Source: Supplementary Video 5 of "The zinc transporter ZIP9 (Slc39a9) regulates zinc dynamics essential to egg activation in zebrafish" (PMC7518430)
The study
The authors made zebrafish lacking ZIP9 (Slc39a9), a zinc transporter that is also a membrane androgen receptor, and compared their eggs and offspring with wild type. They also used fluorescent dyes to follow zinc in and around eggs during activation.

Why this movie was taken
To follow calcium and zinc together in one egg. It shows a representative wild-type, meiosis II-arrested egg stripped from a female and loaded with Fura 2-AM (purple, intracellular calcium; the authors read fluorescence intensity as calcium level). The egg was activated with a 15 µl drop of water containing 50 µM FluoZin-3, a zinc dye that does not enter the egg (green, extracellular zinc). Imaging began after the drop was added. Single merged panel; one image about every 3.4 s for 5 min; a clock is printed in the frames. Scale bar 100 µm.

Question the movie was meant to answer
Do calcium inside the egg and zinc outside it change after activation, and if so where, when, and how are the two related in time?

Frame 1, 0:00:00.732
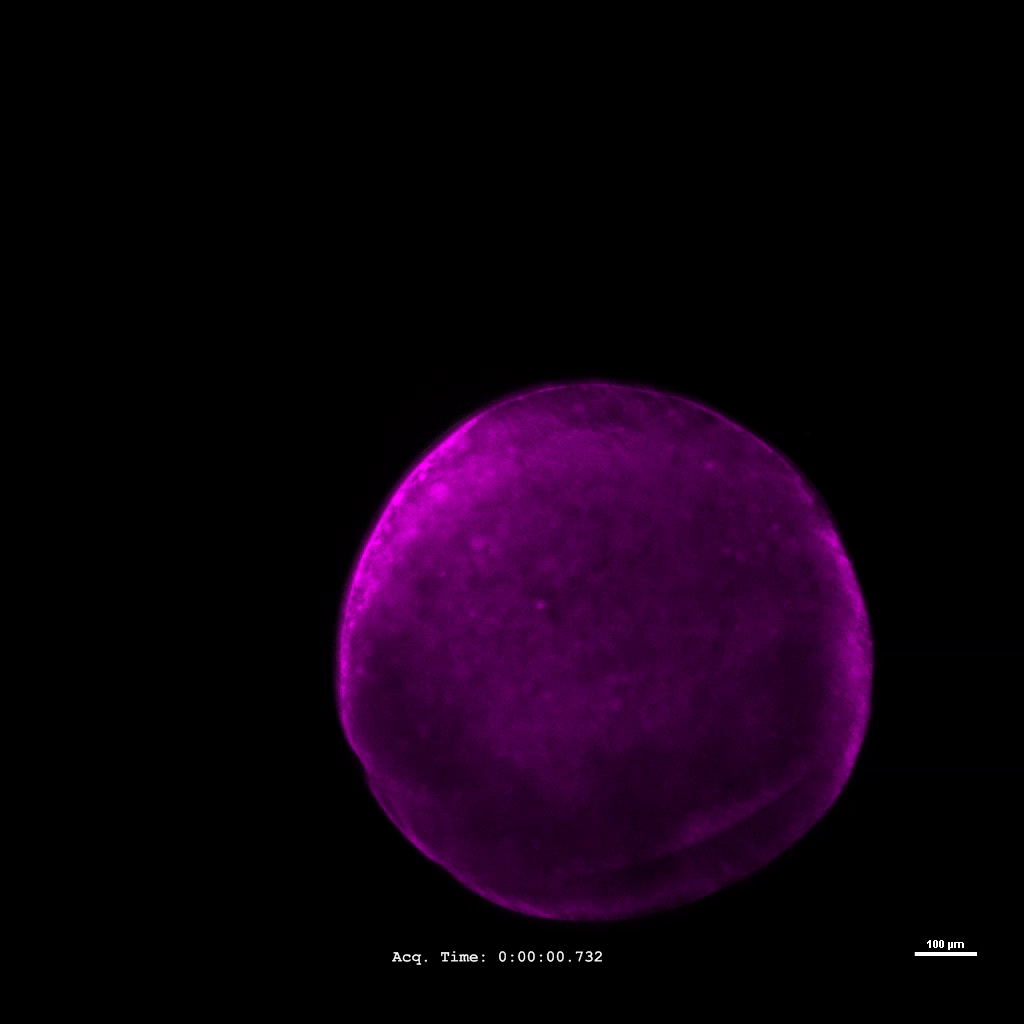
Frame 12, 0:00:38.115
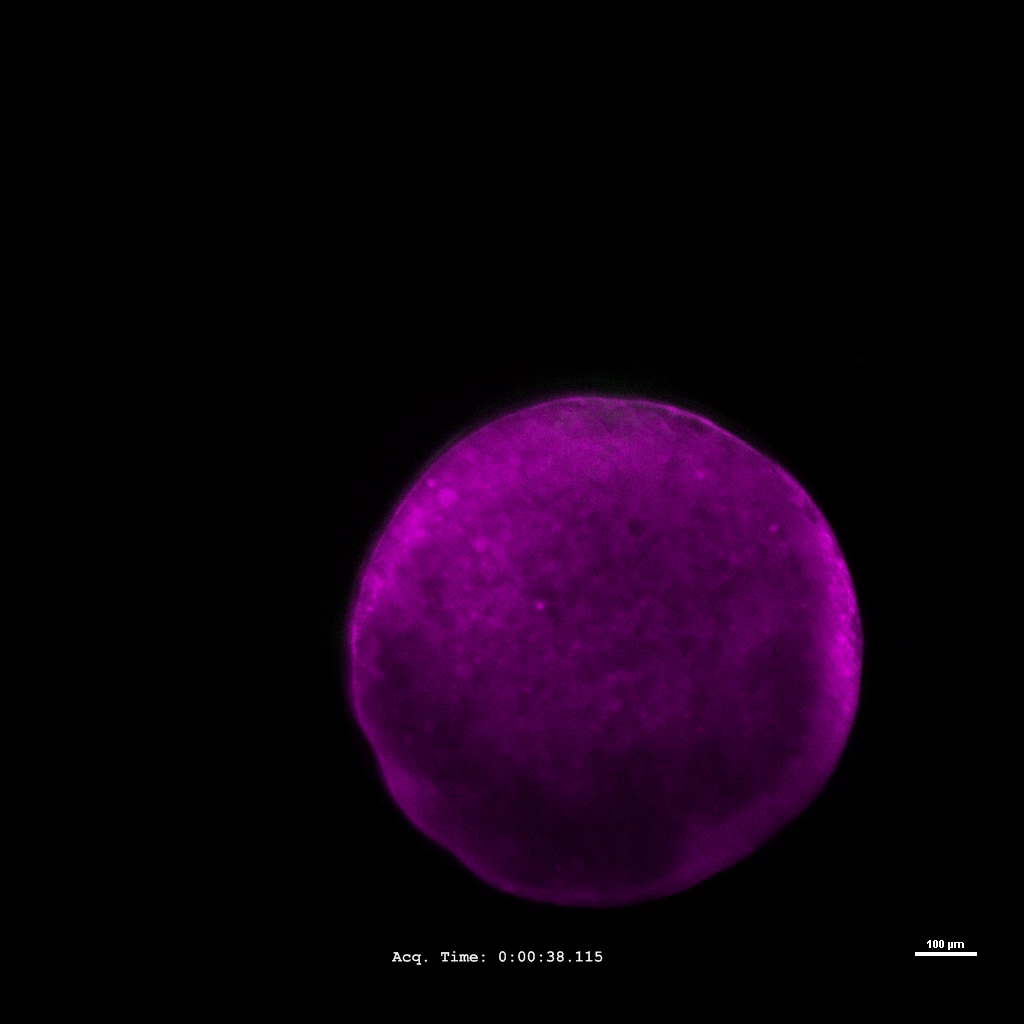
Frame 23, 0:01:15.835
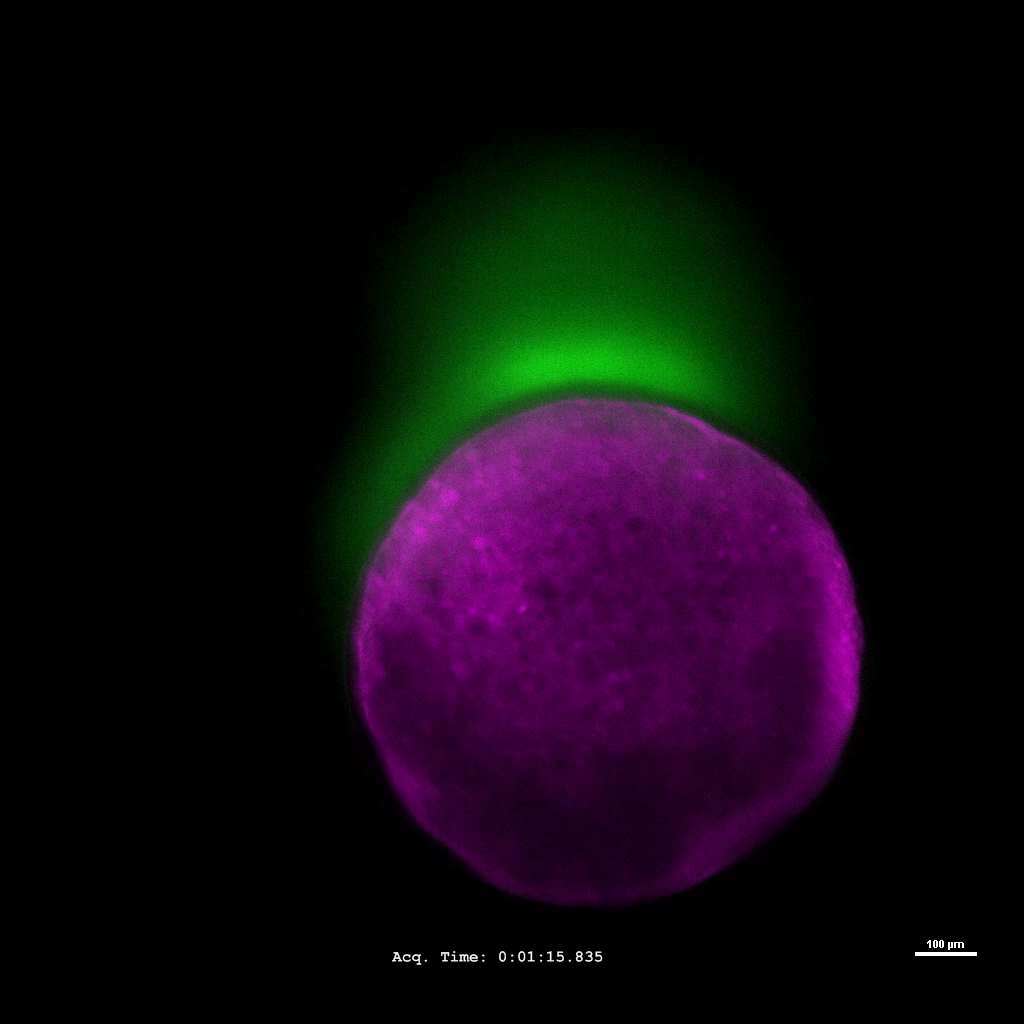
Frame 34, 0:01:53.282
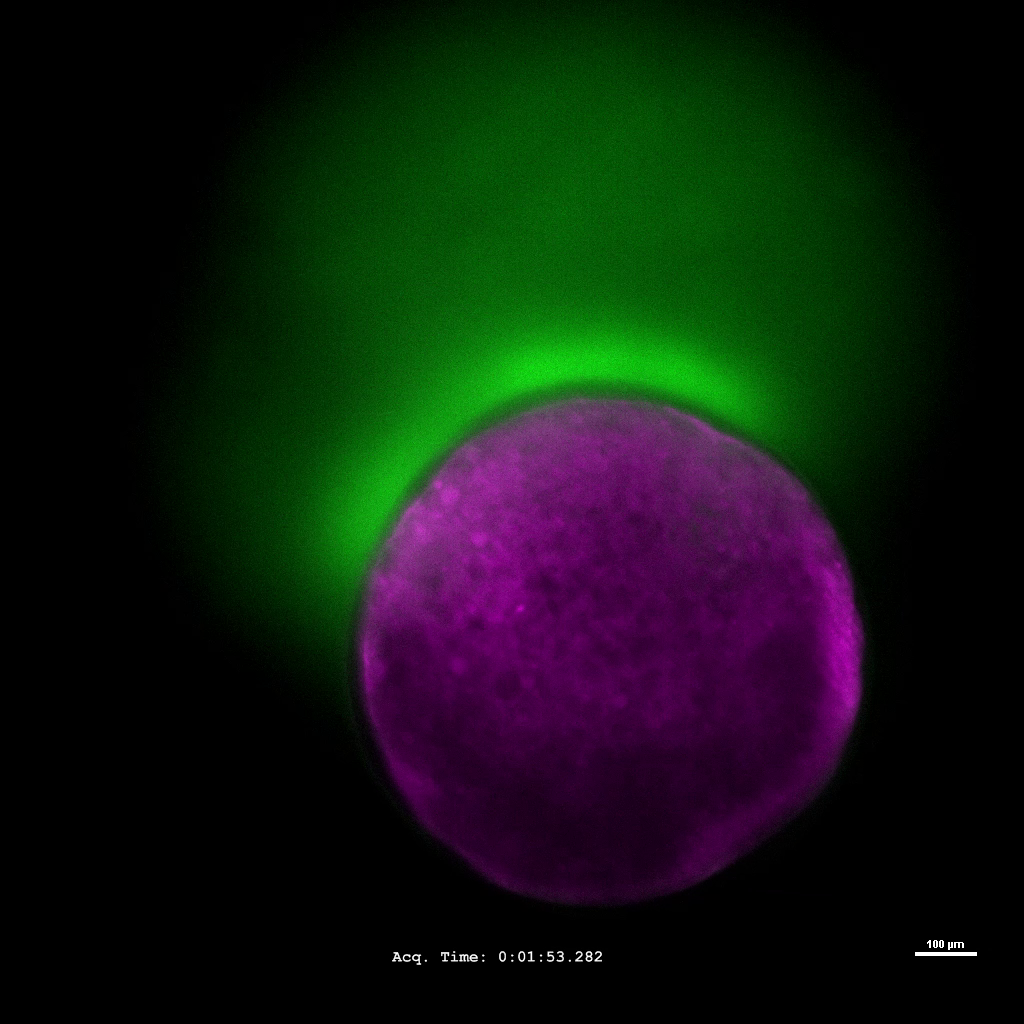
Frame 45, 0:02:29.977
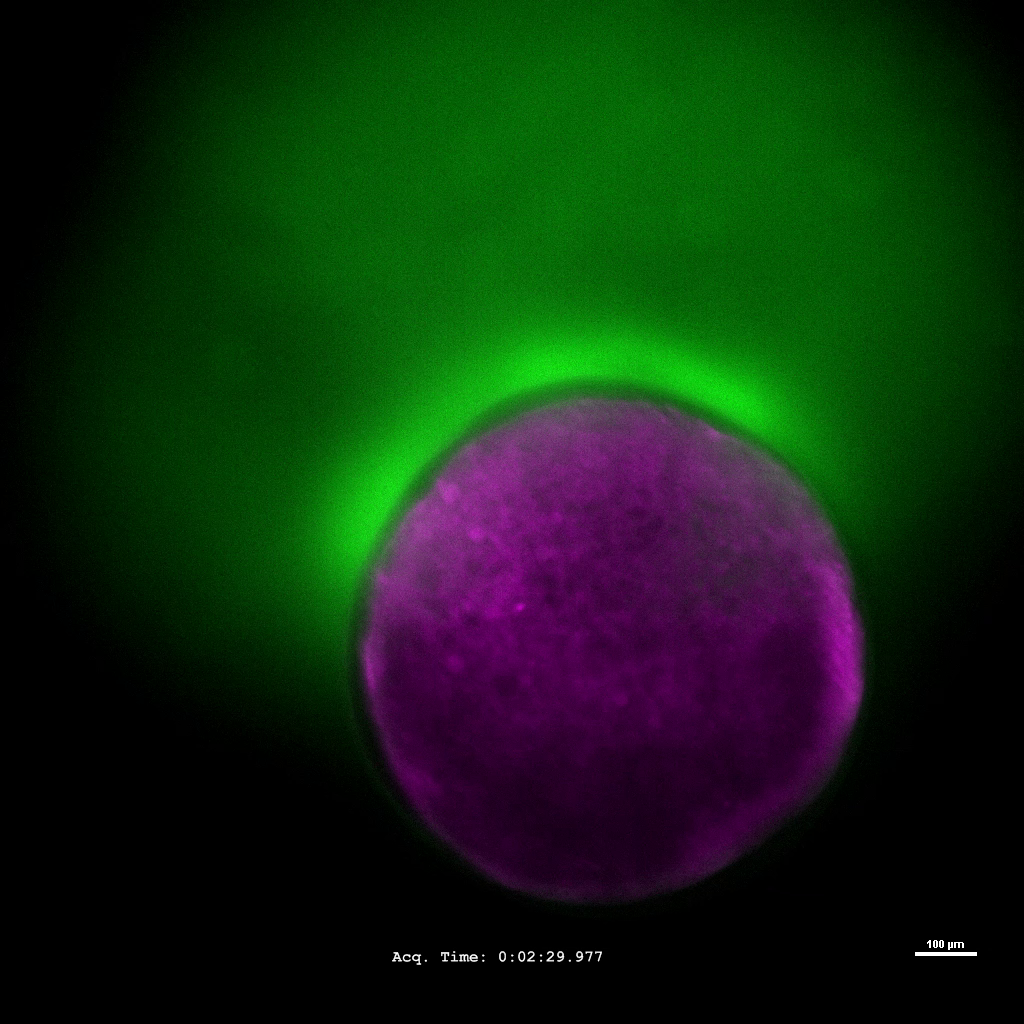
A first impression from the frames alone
Zinc appears in a different spatial order from calcium, so the local lag varies. Fura 2 is high first in one flank, then rises in the adjoining cortex, and peaks last in the opposite flank. FluoZin-3 appears first at the adjoining cortex, then goes back to the bright flank about 15-20 s later, and reaches the other shoulder later still. A fixed calcium-to-exocytosis delay would preserve the calcium order. Zinc instead tracks where Fura 2 rose most in proportion (nearly twofold beside the first site, about 10% at the bright flank), except at the opposite flank, which rose by almost half yet stays nearly dark. Exocytosis may depend on the size of the calcium change or on local granule supply. Uneven dye access is the main alternative.

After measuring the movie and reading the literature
Egg zinc signal appears out of calcium order
In the one zebrafish egg where both were filmed, the zinc glow starts at the top, reaches the flank with the brightest calcium dye about 20 s later and the far side last, which is not the order of the calcium-dye peaks; why is untested, and the idea that a bigger calcium rise gives earlier zinc depends on using an already-activated first frame as baseline.

When a zebrafish egg meets water, calcium rises in its cortex and zinc-filled cortical granules empty. The reader saw that zinc did not follow the calcium order and proposed that the size of the local calcium rise, or local granule supply, sets the delay. Only one egg of one has both dyes, and the decisive tests cannot be run on it: there is no resting frame, drop position, granule label or known animal pole.

The zinc order is real. On the egg face, FluoZin-3 exceeds background at the top at 35 s, at the bright left flank at 56-60 s, at the right shoulder at 52-104 s, and at the far right at 132 s. The left fills in two steps: the edge hardly advances, then a broad patch lights within about 10 s. Movie 3 also shows separate patches, but only a few frames apart, so the 20 s delay is not repeated; mutant Movie 4 has no focal patch.

The calcium order is less secure. Fura peaks run left 12 s, top 15 s, right 18-21 s, but the left-top gap is under one frame. Half-rise is earlier at the top than at the bright flank, though earlier still, on a very small rise, at the lower left. The flank is already 1.3-1.6-fold above its late level in frame 1, the top below it; an earlier start on the left is plausible, but inferred.

The proposed cause fails its main test. On the left, a larger rise predicts earlier zinc when frame 1 is the baseline (rank correlation -0.99) but not with late baselines (+0.14, +0.20); then the flank has the larger rise and the later zinc. On the right the relation remains (-0.72 to -0.89) but cannot be separated from distance to the top.

What the zinc dye reports is also limited. In this egg the bright crest lies beyond the chorion line, with a dim band inside it, and Supplementary Figure 6 shows zinc concentrated at a micropyle. Exit and spread could shape the apparent order. Granular face signal argues for some local release, so a regional delay is not excluded. Edge retreat ran against the zinc order (-0.81) but is confounded by egg movement; texture was uninformative.

The paper reports the whole-egg delay (35.0 +/- 12.4 s, n = 7) and animal-pole bias, not local lags. I found no such map in the passages opened. What is left as new is a mismatch of two dye signals in one egg.

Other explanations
1. Genuine regional difference in release delay (granule supply, actin barrier, priming), about 25%, untested. For: granular face patches and two-step zinc here, patches in Movie 3; a review states that zebrafish eggs lack cortical granules at the animal pole (PMC8446563), so late zinc would follow if the bright flank were the blastodisc. Against: the paper's SI Fig 6 shows zinc STARTING near the animal pole; the 20 s delay is not repeated in Movie 3.
2. Uneven dye from the drop, about 18%, untested: drop position unknown, zinc-free dye dark. Against: a faint green rim on the left by frames 4-10, before any patch, though this could be colour bleed or compression.
3. Zinc timing set by size of the calcium rise, about 7%. For: right side keeps a correlation (-0.72 to -0.89). Against: there it runs along with distance from the top and it vanishes on the left with another baseline. Distance from 85 deg alone gives 0.90 over 0-180 deg, a centre chosen after seeing the data.
Fura cautions: single intensity, sensitive to thickness and loading; it also binds zinc (established knowledge, not tested).

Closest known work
Nearest: PMC7518430 (source; passages opened): same egg and dyes, whole-egg lag and animal-pole asymmetry. Left as new: only that the sector order of zinc onset differs from that of Fura peaks, in one egg.
PMC7423145 (passages opened): FluoZin-3 zinc release from zebrafish eggs on hydration in six of seven, and an enveloping zinc wave in Xenopus; no paired local calcium timing in the passages read.
PMC12173237 (passages opened): GCaMP6s calcium, granule content and actin in zebrafish egg activation; lower calcium in par2a mutants goes with retained granules, so dependence on calcium is known between eggs. No zinc in the passages read.
PMC8446563 (passages opened): review; regional calcium waves from the animal pole, granule-free animal pole.
PMC11821946 (passages opened): review of zebrafish granules and actin; cites Becker and Hart 1999, whose title links actin reorganisation to granule exocytosis in time and space. That paper and Lee 1999 (calcium wave in zebrafish eggs) were seen only as citations, so 'not found' is limited.

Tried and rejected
Texture change in the Fura channel as a dye-independent exocytosis marker: no peak at zinc onset at top or upper left; isolated spikes, cause not established; no positive control, so uninformative. Egg-edge retreat from the chorion as another marker: greatest at the lower left, where zinc is dark, least at the top (rank correlation with zinc onset -0.81 over 12 sectors that reached threshold; time of fastest retreat +0.33, p = 0.29). Taken at face value this opposes the zinc map being an exocytosis map, but the egg also shifts right, so it is not relied on. Dye leak as the cause of the Fura pattern: rejected by timing. Searches for fish calcium-wave/exocytosis delay and Fura-zinc interference gave no direct match.

